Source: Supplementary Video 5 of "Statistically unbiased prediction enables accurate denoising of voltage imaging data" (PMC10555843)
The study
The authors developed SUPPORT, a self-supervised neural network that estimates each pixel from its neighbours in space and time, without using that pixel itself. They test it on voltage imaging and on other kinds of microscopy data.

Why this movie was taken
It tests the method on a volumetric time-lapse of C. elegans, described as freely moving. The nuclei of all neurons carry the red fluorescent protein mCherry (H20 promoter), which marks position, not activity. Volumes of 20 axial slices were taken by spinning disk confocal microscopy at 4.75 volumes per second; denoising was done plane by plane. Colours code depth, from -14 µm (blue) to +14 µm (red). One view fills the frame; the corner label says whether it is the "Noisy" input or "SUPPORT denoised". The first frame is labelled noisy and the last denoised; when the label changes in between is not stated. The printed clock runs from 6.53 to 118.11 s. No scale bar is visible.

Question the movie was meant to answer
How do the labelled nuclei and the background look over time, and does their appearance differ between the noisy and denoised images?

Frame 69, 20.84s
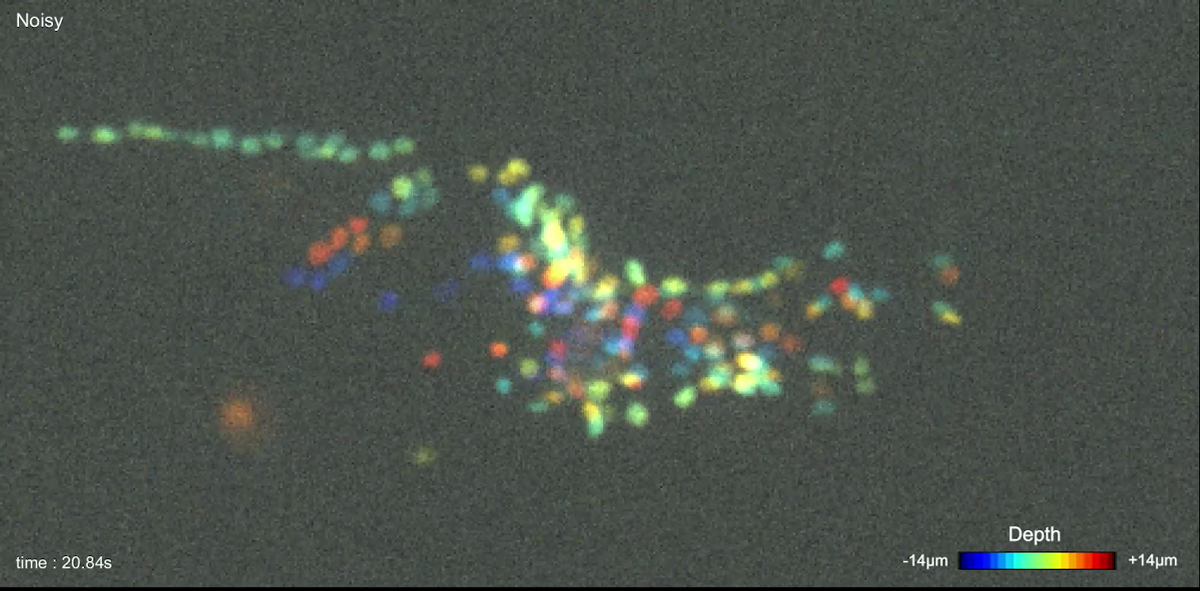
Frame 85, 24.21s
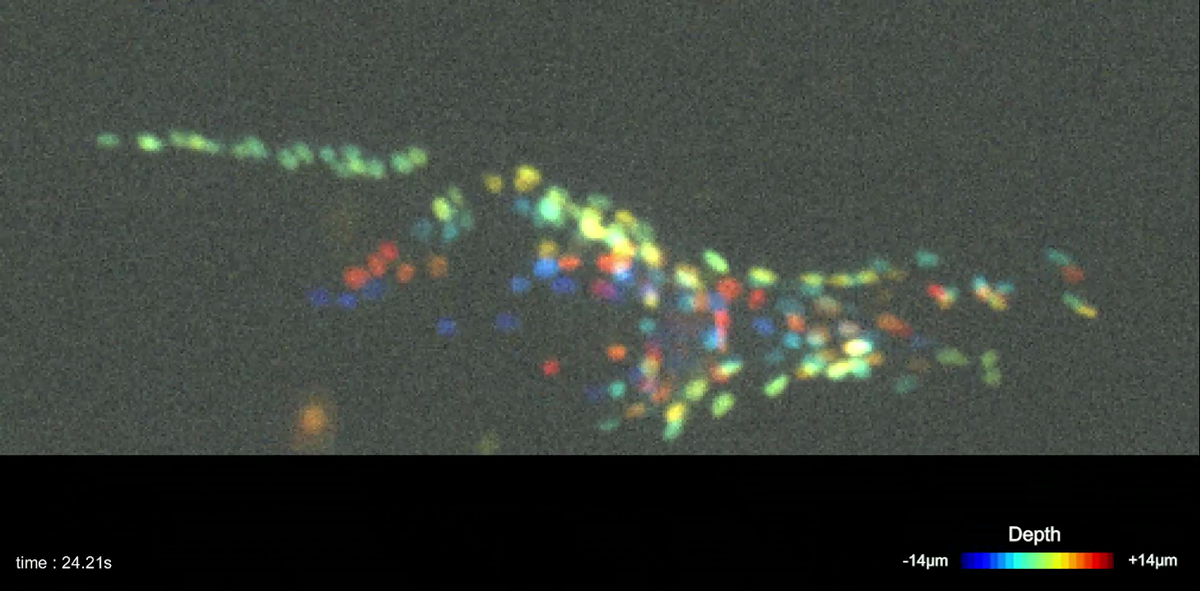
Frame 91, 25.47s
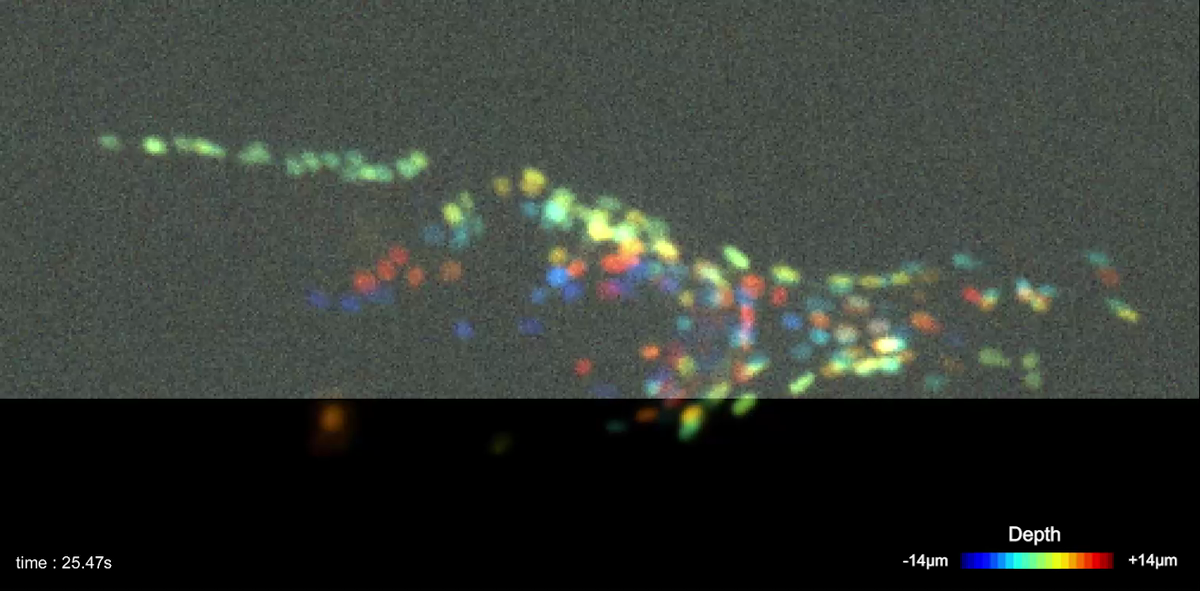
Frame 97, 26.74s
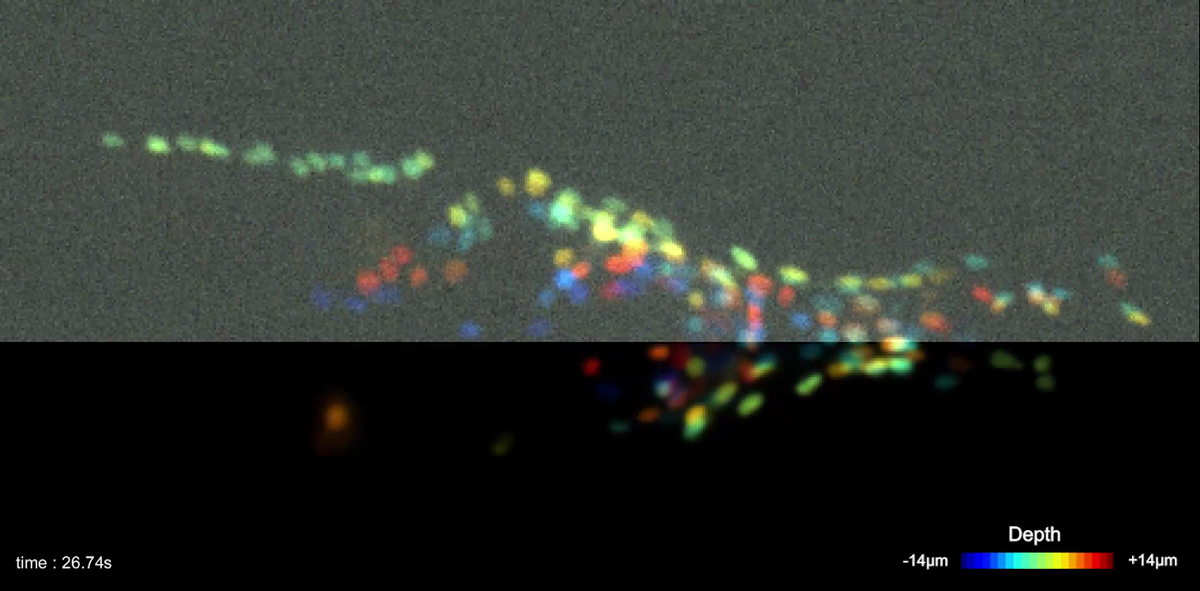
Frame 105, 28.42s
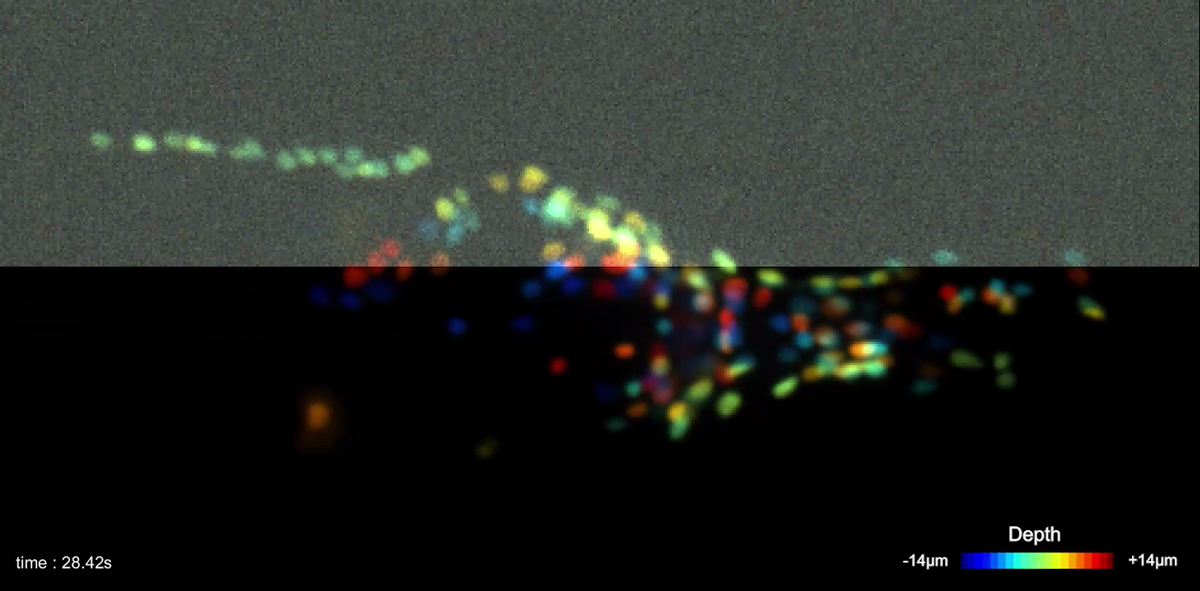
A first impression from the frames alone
The nuclei bordering the ring tilt as the head retracts and stand upright as it extends. Seen in frames: the short column runs almost straight across the body in long postures (about 24, 104 and 115 s), but its dorsal end lies farther back in short ones (about 21 to 22, 102, 109, 112 and 118 s). The notes do not describe this. Inference: the ring region is sheared dorsoventrally as well as shortened, with the dorsal end of the column drawn back further than the ventral end, so the plane of the neuropil may rock with each cycle. The column combines nuclei at different depths, so different sliding on the left and right could imitate part of the tilt.

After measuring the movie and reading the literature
Worm brain's middle slips backward as head shortens
In all 16 head shortenings of one chip-held worm a short column of nerve-cell nuclei leaned further over, and in 14 of the 16 the rest of the row leaned the opposite way, because nuclei in the middle of the head lay farther back than those at its upper and lower edges; the row mostly bows rather than tips, except in the largest retraction.

What cannot be tested comes first: only nuclei are labelled, so neither pharynx nor neuropil can be followed, and there is one animal. The first reader saw a short column of nuclei, at the front edge of the probable nerve ring, lean when the head is short and straighten when it is long, and proposed that the ring plane rocks. The leaning is real. In most episodes the rocking is not.

I tracked nuclei through all 531 volumes. Because nuclei at different depths could slide differently and fake a tilt, I used two at one depth. Their line leans 24° in short postures and 10° in long ones and follows head length with r=-0.93. It leans further in 16 of 16 shortenings, one of them within noise; it does so in noisy and denoised stretches and in near-still frames, so scanning and denoising are not the cause. A pair at the opposite depth agrees in 15 of 16. The reader's direction is right: the column's lower, probably dorsal, end lies farther back.

This column spans only half of the row. The other half leans the opposite way in 14 of 16 episodes, and the end-to-end line barely turns at the median (+0.2°). Among eight nuclei at this level, backward shift is small or absent at the edges and greatest near mid-height; a straight-line, rocking profile fits no better than a constant and a parabola fits about eleven times better, also without rotation correction. So the row mainly bows backward.

Evidence against: the two exceptions are the two largest retractions. In the largest both halves tilted together and every line turned by 6-12°, so real rotation occurs when the head is pulled far back. Two nuclei at nearly equal height shifted by different amounts. Farther forward, lower nuclei moved more than upper ones, nearer to the reader's shear. The pooled bow was not fitted episode by episode. Neck buckling accompanies shortening; with length held constant it explains little of the bow (partial r 0.06), but the two are strongly linked.

That the pharynx slides back inside the body wall is an inference. The source paper treats the recording only as a denoising test. The data come from Toyoshima and colleagues, whose matching recording held the worm in a microfluidic chip, so confinement may contribute. The nearest paper I opened reports that pharynx position differs between animals and displaces nearby neurons, but finds small residual motion within an animal. What is left as new is a reversible bow tied to head length, in one worm; ten searches found no description of it.

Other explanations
Rocking of the whole ring plane (the reader's last step): predicts that both halves of the row and the end-to-end chord turn together. This fails in 14 of 16 episodes, where R2-R4 turns the other way; it fits the largest retraction (frame 497: R1-R2 +11.5°, R2-R4 +10.9°, R1-R4 +11.6°, Ga-Gf +6.0°). As the main cause 0.1; as an addition in deep retractions, likely. Neuropil plane itself not testable.
Neck bending: neck angle correlates with the tilt (r=0.87) and with length (r=-0.91). Partial correlations favour length: tilt with length given neck -0.68, tilt with neck given length 0.24; middle slip -0.63 and 0.06. Bending alone should also tilt the section linearly. As sole cause about 0.07; not fully separable in a worm that buckles when it shortens. The R1-R4 chord follows trunk angle (r=0.81), so trunk bend does turn the chord.
Rolling of the head, or different left/right sliding: height offset of red and blue column nuclei does not follow length (r=0.09; a second pair 0.15) and both depths lean alike; a third pair (Ra-B3) gives r=0.52 for a 2 px change. About 0.03.
Slice-by-slice scanning during motion: the tilt persists in near-still frames and within one depth. Under 0.02.
Denoising, wipe or tracking artefact: slopes -0.19 to -0.23 degrees per px in noisy and denoised stretches alike. Under 0.02.

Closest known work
Nearest: PMC7081613 (opened in passages), Toyoshima 2020. Pharynx position along the body differs between animals and shifts the surrounding dye-filled neurons; pharyngeal cells vary together as a cluster; worms are compressed and distorted in the chip. Same: pharynx and nearby ganglia are partly independent. Different, and what is left as new: a reversible within-animal slip tied to head length, with a bow-shaped profile at ring level. Against us: they report that, within an animal, motion left after translation correction is small.
PMC4894571 (opened), Toyoshima 2016: probable source recording; animal and head neurons 'moved to some extent'; tracking only.
PMC5436637 (opened in passages), Nguyen 2017: brain undergoes large deformation as the worm bends; the method assumes modest deformation around the centreline. No axial slip in the passages read.
PMC12912725 (opened in passages), BrainAlignNet: head warping on sub-second timescales treated as a registration problem.
PMC8009680 and PMC8367385 (titles/abstracts only): tracking methods.

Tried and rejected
First tracker lost anterior nuclei in fast retractions; replaced by a coarse-to-fine tracker with a smooth motion field. Seeds C1, Re, Rf and Gq were unreliable and dropped. B1 is lost around frame 500 (B1-B2 reads -14.4° there), so B1-B2 is secondary evidence. A lead of the tilt over head length by about one volume (r -0.934 against -0.926) is within the volume time and is not claimed. Not run: the bow profile episode by episode, other choices of the eight nuclei, and any neuropil measurement (only nuclei are labelled). No conversion to micrometres was made.

